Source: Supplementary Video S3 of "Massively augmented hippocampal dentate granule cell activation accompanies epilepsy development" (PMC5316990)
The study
The authors trigger status epilepticus (SE, a prolonged seizure) in 6-week-old male C57BL/6 mice with pilocarpine, stop it with diazepam after 40 min, and later cut hippocampal-entorhinal slices (350 µm). They use calcium imaging and patch recording to test how dentate granule cells respond to input at several times after SE, compared with control mice.

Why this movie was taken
It is one of five matching videos (control and four times after SE); this one is a slice from a mouse 14 days after SE. Cells are bulk-loaded with the calcium dye Oregon Green BAPTA-1 (greyscale, brighter when calcium rises, which in these somata reports action potential firing). The perforant path is stimulated at 400 µA, 1 Hz, 10 pulses; a white circle at bottom right marks each pulse. Single-panel swept-field confocal view, 40x objective, 256 × 256 pixels. The methods give 55 frames/s; playback is stated as real time. No clock or scale bar is described.

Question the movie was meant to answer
Which granule cells, and how many, show calcium responses to the stimulus pulses at this time after SE?

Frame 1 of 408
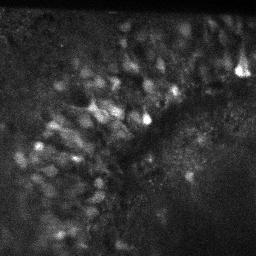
Granule cells of the dentate gyrus form a curved band of packed somata, probably bent around the hilus, where only a few scattered cells have taken up dye. Several cells send a tapering process away from that sparse side, as granule cell dendrites do toward the molecular layer, which supports this orientation. Perforant path axons from entorhinal cortex release glutamate onto those dendrites. In healthy tissue, few granule cells fire to such input, because they rest at negative potentials and local interneurons inhibit them strongly, both feedforward and feedback. This sparse firing is thought to limit how much cortical activity reaches CA3. A granule cell that fires opens voltage-gated calcium channels, and Oregon Green BAPTA-1 in its soma brightens quickly, then decays more slowly as calcium is cleared.

The experiment asks how many cells ten pulses at 1 Hz can recruit 14 days after SE, when inhibition, cell survival and wiring may all have changed.

No pulse marker is present, so the network is at its pre-stimulus baseline. Somata already differ greatly in brightness, and some of the brightest lie along the presumed hilar border. One frame cannot separate uneven dye loading, resting calcium or poor cell health from firing; only a rise time-locked to a pulse would report recruitment.

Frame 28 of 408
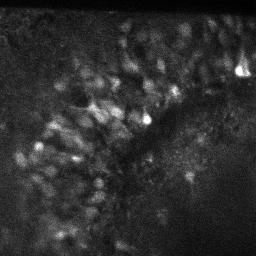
The granule cells stay quiet before stimulation. No soma shows a step-like calcium rise and no pulse marker has appeared, so nothing here suggests spontaneous firing or a synchronous network discharge, even though this tissue went through SE two weeks earlier. That fits granule cells held well below threshold when entorhinal drive is absent, although this quiet stretch lasts only about a second and single spikes in dim cells could be lost in the noise. The dye-filled tissue fades by a few per cent as the dye bleaches, which should not be read as calcium being cleared.

The bright cells along the presumed hilar border show no discrete transients. Heavier dye loading or raised resting calcium, as in damaged cells, could explain their brightness, but the brightest lie near the top of the display range, which could hide a rise. Oregon Green BAPTA-1 also binds calcium tightly, so a cell with high resting calcium may have little range left to report a spike.

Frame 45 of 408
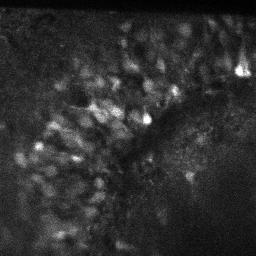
The first perforant path pulse recruits a sparse, scattered set of granule cells. The marker has just ended, and about 0.1 s after its onset roughly ten mostly dim somata have brightened by about 5 to 15%, while most of the band stays level. The rise takes only a few frames, as expected when spikes open voltage-gated calcium channels and Oregon Green BAPTA-1 binds the incoming calcium.

The responders include a soma on the hilar side of the central cluster, several in the outer half of the layer toward the tapering bright pair, and a loose group in the opposite limb of the band. The very bright hilar-border cells and the dye-filled hilar cells do not change.

Entorhinal input therefore reaches this slice and drives some cells past threshold. The silent majority probably stays subthreshold: in living mice, inhibition evoked by medial perforant path input is fast and about four times stronger than excitation [PMC12697386]. Lost synapses or cut axons could also leave some cells silent. One pulse gives no sign of an all-or-none population discharge.

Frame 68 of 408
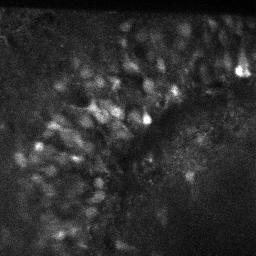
The recruited granule cells clear their calcium and return close to rest before the next pulse. The soma on the hilar side of the central cluster and the outer-layer responders dim steadily after the first pulse, with a time constant of roughly a quarter to a third of a second, so little of the rise is left by now. That fast rise and slower decay are the signature of a brief burst of firing, probably one or a few spikes, followed by pumping and buffering.

The brightest cells by the hilar border hold steady, as do the dye-filled hilar cells, so neither group reports firing.

No delayed or reverberating discharge follows the pulse: no further soma joins in while the responders decay. In other epilepsy models, sprouted mossy fibres can let granule cells re-excite one another, and the first such axons can reach the inner molecular layer within about two weeks of the insult, with others following at about four weeks [PMC5943493]. Here, any recurrent excitation is either too sparse or too well inhibited to sustain visible activity after this pulse.

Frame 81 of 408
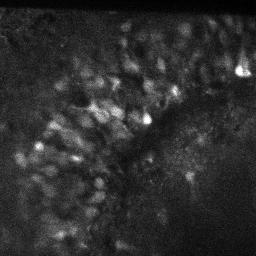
The second perforant path pulse opens this interval and again fires a sparse subset of granule cells, mostly the same ones. The soma on the hilar side of the central cluster rises by about 6%, close to its first response, and several outer-layer somata rise by about 5 to 10%. About 0.4 s after the pulse, these cells are already decaying.

Some cells that answered the first pulse stay silent now, including one soma in the outer layer and one or more in the limb of the band away from the tapering bright pair. Recruitment is therefore no larger than before and probably smaller. Feedback inhibition left from the first volley, or synaptic depression at perforant path terminals, could take the weakest responders back below threshold, but somatic calcium cannot tell these apart.

The dye-filled hilar cells and the very bright hilar-border cells stay level. A second input thus brings no build-up of excitation or loss of inhibition; most visible cells remain below detectable firing.

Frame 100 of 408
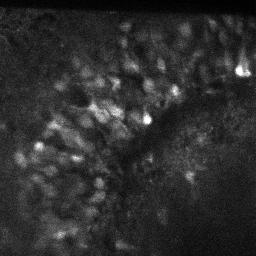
The granule cells that fired to the second pulse finish clearing their calcium, and the third perforant path pulse, marked just before this frame, fires a small subset again. About 0.1 s after it, the soma on the hilar side of the central cluster, a dim outer-layer soma and a small cell at the molecular layer edge have each risen by about 6 to 7%. Their repeated, pulse-locked steps make them reliable responders.

Another outer-layer cell, which rose by more than 10% to the first two pulses, rises by only about 5% now. A cell near threshold would do this, sometimes firing fewer spikes. Fewer somata respond clearly than to the first pulse.

One bright cell within the central cluster drifts up by a few per cent midway between the pulses, too slowly and too late for direct synaptic firing; a slow calcium change or slight movement is possible.

The dye-filled hilar cells stay level. Inhibition may come from interneurons that are undyed or out of focus, so this does not argue against it.

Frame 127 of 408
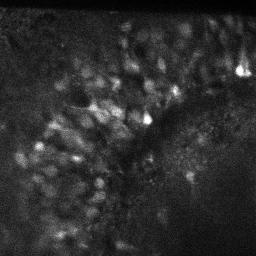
The granule cells that fired to the third pulse return close to rest over most of a second, and the fourth perforant path pulse then arrives, ending just before this frame. About 0.1 s after its onset, the regular responders have stepped up again: the soma on the hilar side of the central cluster by about 7%, a dim outer-layer soma by about 9% and the small cell at the molecular layer edge by about 6%. A few cells in the opposite limb also rise.

The same cells thus fire pulse after pulse, while most of the band does not join them. That suggests stable differences between cells in synaptic drive, inhibition or resting potential, although the movie cannot say which.

The outer-edge cell of the central cluster shows its thin process a little more clearly, but its soma does not brighten with it, so this is no evidence of firing. The dye-filled hilar cells stay level.

No discharge appeared between the pulses, so excitation from the third did not reverberate visibly through recurrent connections.

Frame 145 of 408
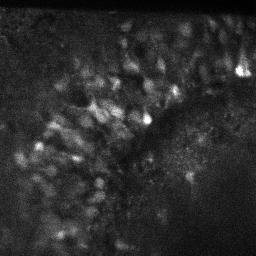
The recruited granule cells clear the calcium admitted at the fourth pulse. By about 0.8 s after it, the soma on the hilar side of the central cluster and the regular outer-layer responders are close to their pre-pulse level, having dimmed steadily rather than flickered. Each pulse so far has therefore produced a brief response that largely resets before the next.

This recovery matters for the circuit. At 1 Hz, both the spike-evoked calcium and, probably, most of the synaptic excitation have time to fade, so successive inputs meet nearly the same starting state. Slow inhibition or synaptic depression could still carry over, which would fit the loss of some cells after the first pulse.

The rest of the band shows no step, and the dye-filled hilar cells are level too, so there is no sign of a late discharge feeding back onto the granule cells.

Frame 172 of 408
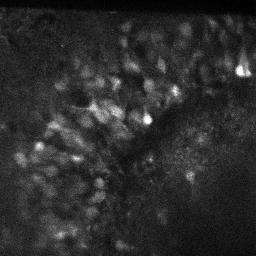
The fifth perforant path pulse, early in this interval, again fires a small subset of granule cells and not the population. The soma on the hilar side of the central cluster rises by about 6% and a dim outer-layer soma by about 9%, then both decay; about 0.7 s after the pulse they are close to rest. The small cell at the molecular layer edge responds more weakly, by about 4%.

The variable outer-layer cell fails almost completely this time, although it rose by more than 10% to the first two pulses. Failures in one cell while its neighbours still fire suggest that it sits near threshold, rather than that the stimulus has failed.

The dye-filled hilar cell with a process only flickers, giving no sign of synaptically driven firing there.

Five inputs at 1 Hz have recruited no growing share of the band. Strong inhibition or negative resting potentials could hold the silent majority, as could weak or missing perforant path synapses on those cells. Small single-spike signals may still be hidden.

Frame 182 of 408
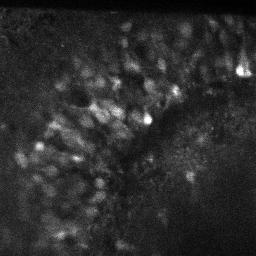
The sixth perforant path pulse has just arrived and the sparse set of granule cells fires again. This frame falls about 0.1 s after the pulse, near the peak of the calcium rise: the soma on the hilar side of the central cluster and the small cell at the molecular layer edge are up by about 6%, and a dim outer-layer soma by about 9%.

The variable outer-layer cell, which failed to the fifth pulse, now rises by about 13%. Its recovery shows that the cell and its dye are healthy and that its failures are probably real changes in firing, since the same stimulus lifts it past threshold on some trials and not on others.

Most of the band shows no step, and the dye-filled hilar cell with a process stays level through the pulse.

The pulses keep a regular rhythm. Repeated input still has not visibly worn down inhibition or built up excitation; the network answers each pulse with a few cells, some steady and some intermittent.

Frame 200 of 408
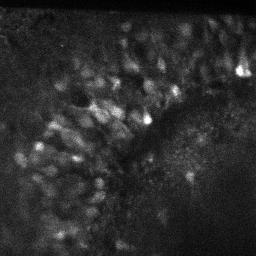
The granule cells that fired to the sixth pulse settle back close to rest, which answers the question left open at frame 182 of whether any cell brightened for a biological reason. Over about 0.6 s, the soma on the hilar side of the central cluster, the regular outer-layer cells and the variable one dim steadily, as expected when pumps and buffers clear spike-evoked calcium. Cells in the central cluster that merely looked sharper show no such decline, so sharpness alone is a poor guide to firing here.

The bright cells along the hilar border and the dye-filled hilar cell with a process show no decay of this kind.

No late discharge appears either, so any recurrent excitation is still too weak or too well inhibited to drive visible firing. The seventh pulse, due in about a quarter of a second, will therefore probably meet a network near its starting state. Single spikes, particularly in dim cells, could still be missed.

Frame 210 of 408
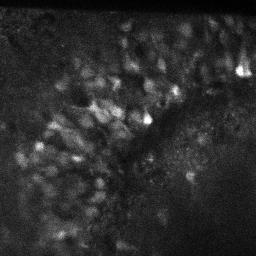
The seventh perforant path pulse, shortly before this frame, fires the sparse granule cell set again. About 0.1 s after it, the soma on the hilar side of the central cluster and the small cell at the molecular layer edge are up by about 6%, and two outer-layer somata by about 8 and 11%.

In the limb of the band away from the tapering bright pair, one or two cells that usually answer weakly or not at all rise by about 8 to 10%. Meanwhile another outer-layer cell that responded to the earlier pulses barely changes. The membership therefore shifts from pulse to pulse around a constant core, as expected if several cells lie near threshold and synaptic release or inhibition varies between trials.

The dye-filled hilar cell with a process stays level, so nothing suggests that it fired.

Seven inputs have produced no visible facilitation across the band and no collapse of inhibition. Isolated single spikes could still be missed.

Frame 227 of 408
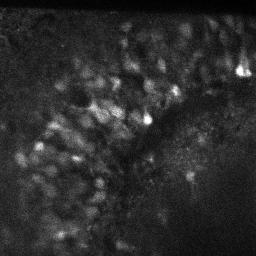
The recruited granule cells decay after the seventh pulse, confirming that their rises were spike-evoked calcium. By about 0.7 s after that pulse, the soma on the hilar side of the central cluster and the outer-layer responders have returned close to the level from which they started. The two limb cells that fired more strongly than usual have dimmed as well.

The rest of the band holds its Oregon Green BAPTA-1 signal apart from a slow, shared fading that fits bleaching. This difference separates the cells that fired from those that did not.

The dye-filled hilar cell with a process is level, and no late discharge appears. Any synaptic excitation from this pulse has probably faded without engaging recurrent circuits, leaving the network near rest for the eighth pulse, due in about a quarter of a second. Small single-spike transients could still be hidden in the noise.

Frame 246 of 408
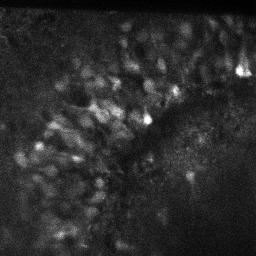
The eighth perforant path pulse, early in this interval, recruits only the most reliable granule cells. The soma on the hilar side of the central cluster and the small cell at the molecular layer edge rise by about 5%, and a dim outer-layer soma by about 8%; by about 0.5 s they are on the way back to rest.

The variable outer-layer cell nearly fails again, and the limb cells that fired to the seventh pulse contribute little. This is one of the smallest responses of the train so far, so excitation is not accumulating. Trial-to-trial variation in transmitter release or inhibition near threshold could account for it.

The dye-filled hilar cell with a process shows that process slightly more clearly just after the pulse, but its soma stays level, so this is not evidence of firing.

Inhibition has not visibly worn down after eight inputs. Poor perforant path contact could still explain why many cells never respond, but not the failures of cells that fired to other pulses.

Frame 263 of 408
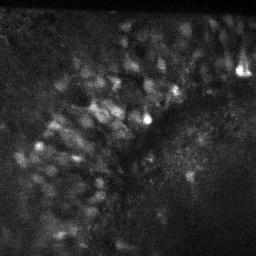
The granule cells finish clearing their calcium after the eighth pulse and then answer the ninth. No delayed discharge followed the eighth input. The ninth perforant path pulse arrived on schedule just before this frame, and about 0.1 s later the soma on the hilar side of the central cluster is up by about 6%, a dim outer-layer soma by about 7% and the small cell at the molecular layer edge by about 8%.

The variable outer-layer cell, nearly silent to the eighth pulse, rises by about 10%, and cells in the limb away from the tapering bright pair rejoin with rises of about 7 to 11%. Recruitment thus recovers without spreading across the band.

The dye-filled hilar cell with a process is level before and after the pulse, as are its fainter neighbours, so this pulse gives no sign of mossy-cell or interneuron firing.

With one pulse left, any progressive loss of inhibition at 1 Hz is too small to show. Most visible cells probably remain subthreshold.

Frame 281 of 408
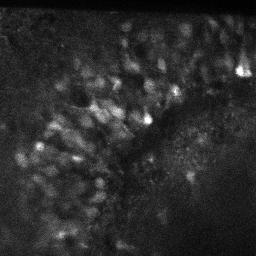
The granule cells recruited by the ninth pulse return close to rest, so the late phase left open at frame 263 is a normal decay. About 0.8 s after that input, the soma on the hilar side of the central cluster, the outer-layer responders and the limb cells have all dimmed from their peaks as calcium was pumped out and buffered.

The cell at the cluster's outer edge again shows its thin process more clearly, but the process comes and goes without a matching somatic rise, so small focus or noise changes explain it better than dendritic calcium entry. The dye-filled hilar cell with a process is level too.

No delayed discharge appears, so any recurrent excitation is still too weak or too well inhibited to show. The tenth pulse, due in about a quarter of a second, will probably reach a network near its starting state, although the cells that fire most regularly may keep a little residual calcium from one pulse to the next.

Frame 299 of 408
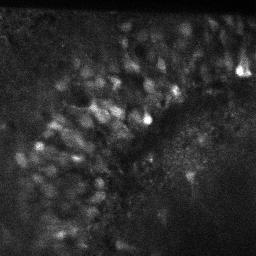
The tenth and last perforant path pulse fires the same sparse granule cell set. The soma on the hilar side of the central cluster and the small cell at the molecular layer edge rise by about 6%, and two outer-layer somata by about 7 and 10%; by about 0.4 s after the pulse they are decaying. Another outer-layer cell, which answered the first pulse and changed little between, rises by about 8%, so silence during the train did not mean that it had lost its input.

The dye-filled hilar cell shows its process more sharply at the end, while its soma stays level, so the process gives no evidence of firing.

Across the train, at least eight somata respond repeatedly, roughly a tenth of the distinguishable dye-filled granule cells, and a few more respond once or occasionally. Three answer essentially every pulse. The first pulse recruits the most cells. Inhibition or negative resting potentials probably keep the rest silent, though weak input to individual cells is not excluded, and dim or single-spike responders may be missed.

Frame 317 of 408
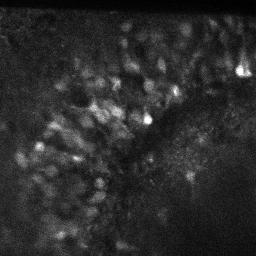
The granule cells complete their recovery about a second after the last perforant path pulse, with no delayed discharge. The soma on the hilar side of the central cluster and the regular outer-layer responders not only lose the tenth response but sink slightly below the level from which that response started. They had therefore probably carried a small calcium residue from pulse to pulse, which their pumps now have time to remove.

Cells that never responded show no such extra fall, only the shared slow fading of the dye. The dye-filled hilar cell with a process varies a little in sharpness, but its soma shows no rise and decay.

No further marker has appeared at the time an eleventh pulse would be due, which fits a completed train of ten. Without new input, the responding cells stop stepping up, which ties their earlier rises to the stimulus. The visible network has not begun to fire as a group on its own, so any recurrent excitation is too weak or too well inhibited to sustain activity here.

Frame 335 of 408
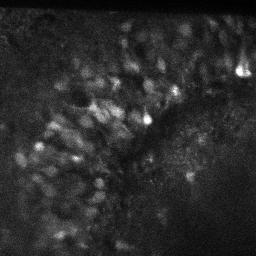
The granule cells stay at rest about 1.8 s after the last perforant path pulse, and no delayed discharge appears. The train has ended at ten pulses.

This stimulus-free stretch serves as a control. The soma on the hilar side of the central cluster and the outer-layer responders, which stepped up at pulse after pulse, now only flicker by about 1% with no step at the former pulse interval. Their earlier rises of 5 to 10% therefore needed synaptic input and cannot be put down to noise. The outer-edge cell's process still varies in clarity without input, so that change was not a response.

The regular responders are still sinking slightly, which fits the last residual calcium being cleared along with some bleaching.

The dye-filled hilar cell stays level too. Synaptic excitation has probably decayed completely, with no sign of slow recurrent build-up, but single-spike signals below this flicker remain possible.

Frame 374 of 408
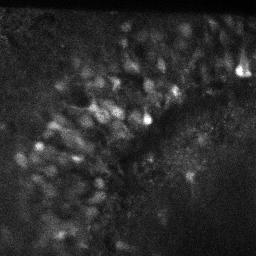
The granule cells remain largely at rest about 3 s after the last perforant path pulse, with no population discharge, but calcium rises without stimulation in one or two cells. The small soma at the molecular layer edge, which had fired to every pulse, climbs by about 4 to 6% over roughly a second while the tissue around it stays level. A bright cell within the central cluster rises by about 2 to 3% in the same period.

Because no pulse drives these changes, they could reflect spontaneous firing or a slow calcium rise. Slight movement is possible too, though the level surroundings argue against a general focus change. Astrocytes also take up bulk-loaded dye and can show slow calcium signals, so the cluster cell in particular could be glial.

The other regular responders, including the one on the hilar side of the central cluster, stay quiet, so the activity does not spread. The dye-filled hilar cells show no slow rise. The network is therefore stable without input, apart from isolated cells.

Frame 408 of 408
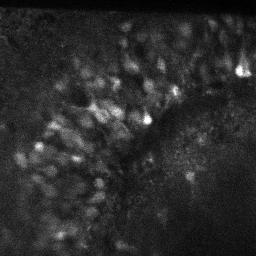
The granule cells end the recording mostly at rest, more than 4 s after the last perforant path pulse. The small soma at the molecular layer edge is the exception: its calcium falls back part-way and then climbs again by about 5% without any pulse, so its rises come in episodes. It may now be firing spontaneously, although a slow non-spiking calcium change is not excluded. No neighbour follows it, and the dye-filled hilar cells stay level.

For the movie's question, at least eight somata, roughly a tenth of the distinguishable dye-filled granule cells, responded repeatedly at 14 days after SE. They include the soma on the hilar side of the central cluster and several in the outer half of the layer; a few further cells responded only to the first or to occasional pulses.

The slice shows no mass firing of the kind expected if inhibition had collapsed. Surviving interneurons and negative resting potentials probably hold most cells below threshold. The input is not severed, because some cells answered every pulse, but it could be weak to others. Patch recordings would separate these explanations.

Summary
Perforant path axons release glutamate onto granule cell dendrites, while negative resting potentials and interneuron inhibition normally keep most granule cells below threshold. A cell that fires admits calcium, and its somatic Oregon Green BAPTA-1 signal jumps and then fades. Ten regular pulses begin at frames 42, 69, 97, 124, 152, 179, 207, 233, 260 and 287. At 1 Hz, that spacing means about 27 displayed frames per second, so the movie lasts about 15 s, with pulses from about 1.5 to 10.5 s.

The granule cells were quiet beforehand. Each pulse then fired a small, scattered subset, with rises of about 5 to 15% within about 0.1 s and decay over roughly a quarter to a third of a second. Most of the band stayed level. Recruitment did not build up, no population discharge followed, and the responders settled to rest after the train. The whole field also faded by about 8%, which fits dye bleaching.

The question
At least eight somata respond repeatedly, roughly a tenth of the distinguishable dye-filled granule cells; a stricter single-pulse test gives up to eleven. Three respond to essentially every pulse: one on the hilar side of the central cluster, one dim soma in the outer half of the layer, and a small one at the molecular layer edge. The others are intermittent or weaker, in the outer layer and in the limb away from the tapering bright pair. The movie therefore answers the question, although dim, out-of-focus and single-spike responders may be missed, so the count is a lower estimate.

The matching movies put this in context. By the same measure, the control slice is similarly sparse (6 of 122 bright spots, against 8 of 135 here, including some spots that are not granule cells), while the slices at 3 to 7 days, 2 to 3 months and 6 months show about 35 to 50% responding. This 14-day slice thus looks close to control, between two hyperactive periods. One slice per time cannot establish that alone. Because some cells fire reliably here, the input is not severed, but weaker or partly cut input could still contribute.

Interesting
First, the dip at 14 days suggests that early hyperexcitability is temporarily compensated and later returns by another route. In mice with mossy cells selectively killed, granule cells are hyperexcitable at 4 to 11 days and normal by about 6 weeks, and inhibitory sprouting begins at about 2 weeks [PMC3569840]. A similar repair after SE is a guess. Inhibitory currents recorded across these times, with stimulation matched by field potential, would test it.

Second, the first pulse recruits the most cells, and at least two somata answer it alone. Slow feedback inhibition or perforant path depression could silence them afterwards. The pattern is clear in these cells but comes from one train; repeating it with GABA-B receptors blocked would help separate the two.

Third, the small soma at the molecular layer edge shows episodic rises of about 4 to 6% after the train, without a pulse and while its surroundings stay level. It could be a granule cell that has begun firing spontaneously or a cell with slow calcium signals. Confidence is moderate that the rise is real and low as to its cause; a cell-attached recording would tell.

